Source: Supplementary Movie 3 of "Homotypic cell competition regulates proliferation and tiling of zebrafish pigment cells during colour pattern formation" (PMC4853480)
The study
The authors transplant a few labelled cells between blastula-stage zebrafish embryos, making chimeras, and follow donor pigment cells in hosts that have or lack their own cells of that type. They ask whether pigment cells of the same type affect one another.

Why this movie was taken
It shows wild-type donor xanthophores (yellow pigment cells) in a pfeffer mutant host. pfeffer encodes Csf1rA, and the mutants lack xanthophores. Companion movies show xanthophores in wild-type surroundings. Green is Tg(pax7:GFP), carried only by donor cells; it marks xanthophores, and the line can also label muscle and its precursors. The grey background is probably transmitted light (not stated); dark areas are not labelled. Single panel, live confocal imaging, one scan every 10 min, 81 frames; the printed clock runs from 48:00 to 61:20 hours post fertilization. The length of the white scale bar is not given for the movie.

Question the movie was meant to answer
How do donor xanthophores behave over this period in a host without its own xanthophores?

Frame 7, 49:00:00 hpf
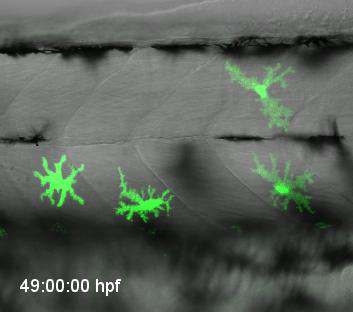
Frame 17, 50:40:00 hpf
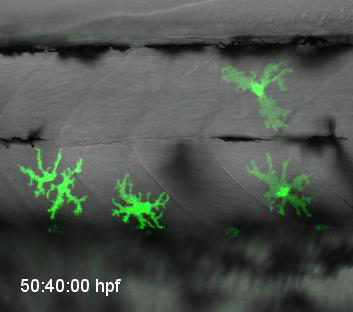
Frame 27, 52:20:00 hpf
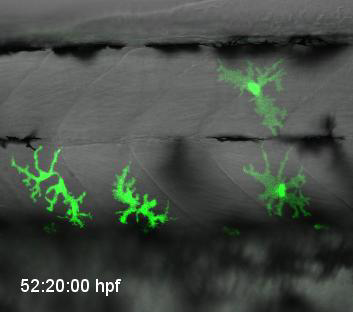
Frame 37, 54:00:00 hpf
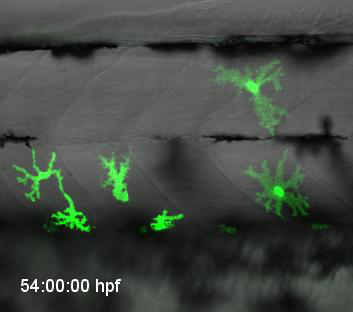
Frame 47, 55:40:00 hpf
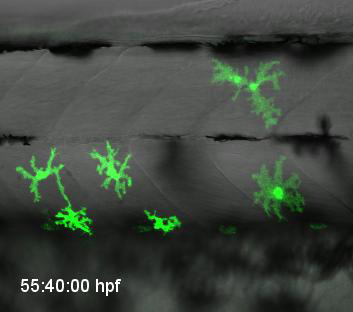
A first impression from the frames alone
Branched xanthophores divide without full rounding, and the daughters refill the mother's footprint. Seen: at each division the arms shorten, thicken or smooth, but several major arms stay out while a cleft crosses the body. In the founder above the myoseptum the frayed edges are stripped back to smooth arms at 54:50-55:10. By 55:30-55:40 ragged sheets again occupy nearly the same anterior, dorsal-posterior and ventral areas, now shared between two cells. Established: most animal cells round up for mitosis, although some elongated cells do not. Inference: a differentiated pigment cell may keep adhesions through mitosis and use them as tracks for respreading, so shape and territory are inherited rather than rebuilt. The smoothing could partly reflect GFP released from the nucleus or thicker arms.

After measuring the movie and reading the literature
Pigment cells divide while keeping their arms out
In one movie, all four star-shaped yellow pigment cells of a zebrafish embryo divided without becoming round in any ten-minute scan: they smoothed their fringes, kept several main arms and shared them between two daughters, which covered much of the same ground again for an hour or two before drifting apart.

Many animal cells become round to divide. In 4 of 4 divisions here, in one fish, the donor xanthophores did not: every scan viewed around each division shows arms. Fringes smoothed, several thick arms stayed out, and a cleft shared them between two daughters. Circularity never exceeded 0.43 and was 0.20 in two cells, whichever brightness threshold was used. A round stage hidden between ten-minute scans is unlikely, but rounding in depth cannot be judged from projections.

How far the cells shrink is less certain. Area fell 12-32% in two cells (A, B) at every threshold. In the lower-right cell it fell 25-42% except at the highest threshold. In the cell above the myoseptum (D), it fell at low thresholds but rose at high ones, because dim sheets brightened as they narrowed. Part of the smoothing there is therefore redistributed GFP. Nuclear contrast dropped in all four, as expected if the nucleus opened, but only two fell further than the fluctuations of non-dividing nuclei in Movie 1, where just 18 of 36 could be followed.

Refilling of the mother's footprint is real but brief. An hour later, 53-70% of lost ground was covered again, against 14-23% of fresh ground at the same distance, in 4 of 4. Near retained arm tips the contrast remains, 40-79% against 4-18%. Ordinary shape fluctuation also refills, by 29-45% on average; three cells exceed its maximum, one of them by only 0.01, and the lower-middle cell does not. Overlap of mother and daughters never beat non-dividing overlap where this could be compared, hardly beat a rotated outline in two cells, and faded to 0.15-0.53 after 200 minutes. So arms are reused for an hour or two; territory is not inherited. Retained adhesions as tracks are untested, and regrowth from stubs would be enough.

The source paper counts these divisions and shows all four, visibly branched, in Fig. 3h-k, without comment on shape in the passages read. Figs 1 and 2 and the supplement do not show them. Division without rounding is published for endothelial tip cells and neural crest leaders (PMC7619237). What is left as new is the cell type, with many arms shared between daughters; my search was limited. This is a new case of a known kind. One-minute imaging of membrane, chromosomes and adhesions would decide the mechanism.

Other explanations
1. Brief full rounding between scans, about 5%. Against: the smoothed-to-cleft stage spans 2-4 scans, all branched with arms at the same places; the far extent (28-42 px) changes by only -9 to +2 px over four scans. Not excluded: a shorter event, or swelling of the cell body in depth.
2. Retraction fibres around a rounded body, about 8%. Against: arms are thick and filled with GFP and the body is not round. For: C is compact (0.43).
3. Smoothing is only GFP leaving the nucleus or brightening, about 10%. Against: area falls in A, B and C at thresholds 20-45 and frayed edges visibly go. For: D's area falls at 20-30 but rises at 45-60, so part of its change is brightening.
4. Ordinary fluctuation explains the refilling, about 20% overall, most plausible for B. Against: the other three exceed the interphase maximum, though D by 0.01. Interphase losses in A and B (up to 27% and 36%) are as large as the mitotic loss (28%, 35%), so size of loss is not special there.
5. Simple regrowth from retained stubs, without tracks, about 60% as the cause of refilling. The tip-matched test (0.40-0.79 v 0.04-0.18) favours the old ground, but direction of the stub is not fully controlled.
6. Two overlapping cells separating, under 3%. Against: one bright nucleus becomes two, and the paper marks these as divisions.

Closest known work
Nearest, opened: PMC7619237, 'isomorphic' division in vivo, in endothelial tip cells, zebrafish trunk neural crest leaders and other mesenchymal-like cells (7 types; the list is in a supplement I could not read, and Methods mention mouse melanoblast movies). Same: interphase shape kept through mitosis, protrusions not fully withdrawn. Differs: elongated front-rear cells scored by aspect ratio at 1-3 min intervals, with unequal daughters; the passages read do not mention xanthophores, many-armed cells or refilling. Left as new: four many-armed xanthophores, arms shared out, short-lived refilling.
Opened: PMC7423972, review of mitotic rounding and retraction fibres; these cells do not become round. PMC9214262, asymmetric division of neural crest leaders; no arm retention in the passages read.
Abstract only: PMC7614879 and PMC4931277, shape memory despite rounding; PMC4610218, endothelial division; PMC7687863, melanoblasts.

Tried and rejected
- Better overlap across division than without: rejected, below the mean in 3 of 3 cells with a before-division control.
- Lasting outline memory: rejected, decays over hours.
- Overlap beyond rotated outline: clear in A and D, thin in C, absent in B.
- Area loss at all thresholds: holds in A and B; fails for D at 45-60 and C at 60.
- Refilling beyond all interphase fluctuation: 3 of 4, D by 0.01; B fails.
- Contrast loss as specific to division: an earlier draft said no Movie 1 nucleus showed it; withdrawn. Movie 1 reaches 0.73, so A (0.87) and B (0.74) are not distinct from it.
- Movie 2: oblique 3D rendering with fading green, inspected but not measured.
- Literature searches: no direct match for xanthophores, but limited to titles and abstracts of open papers.
- Could not be run: membrane, histone or adhesion imaging, one-minute scans, depth.

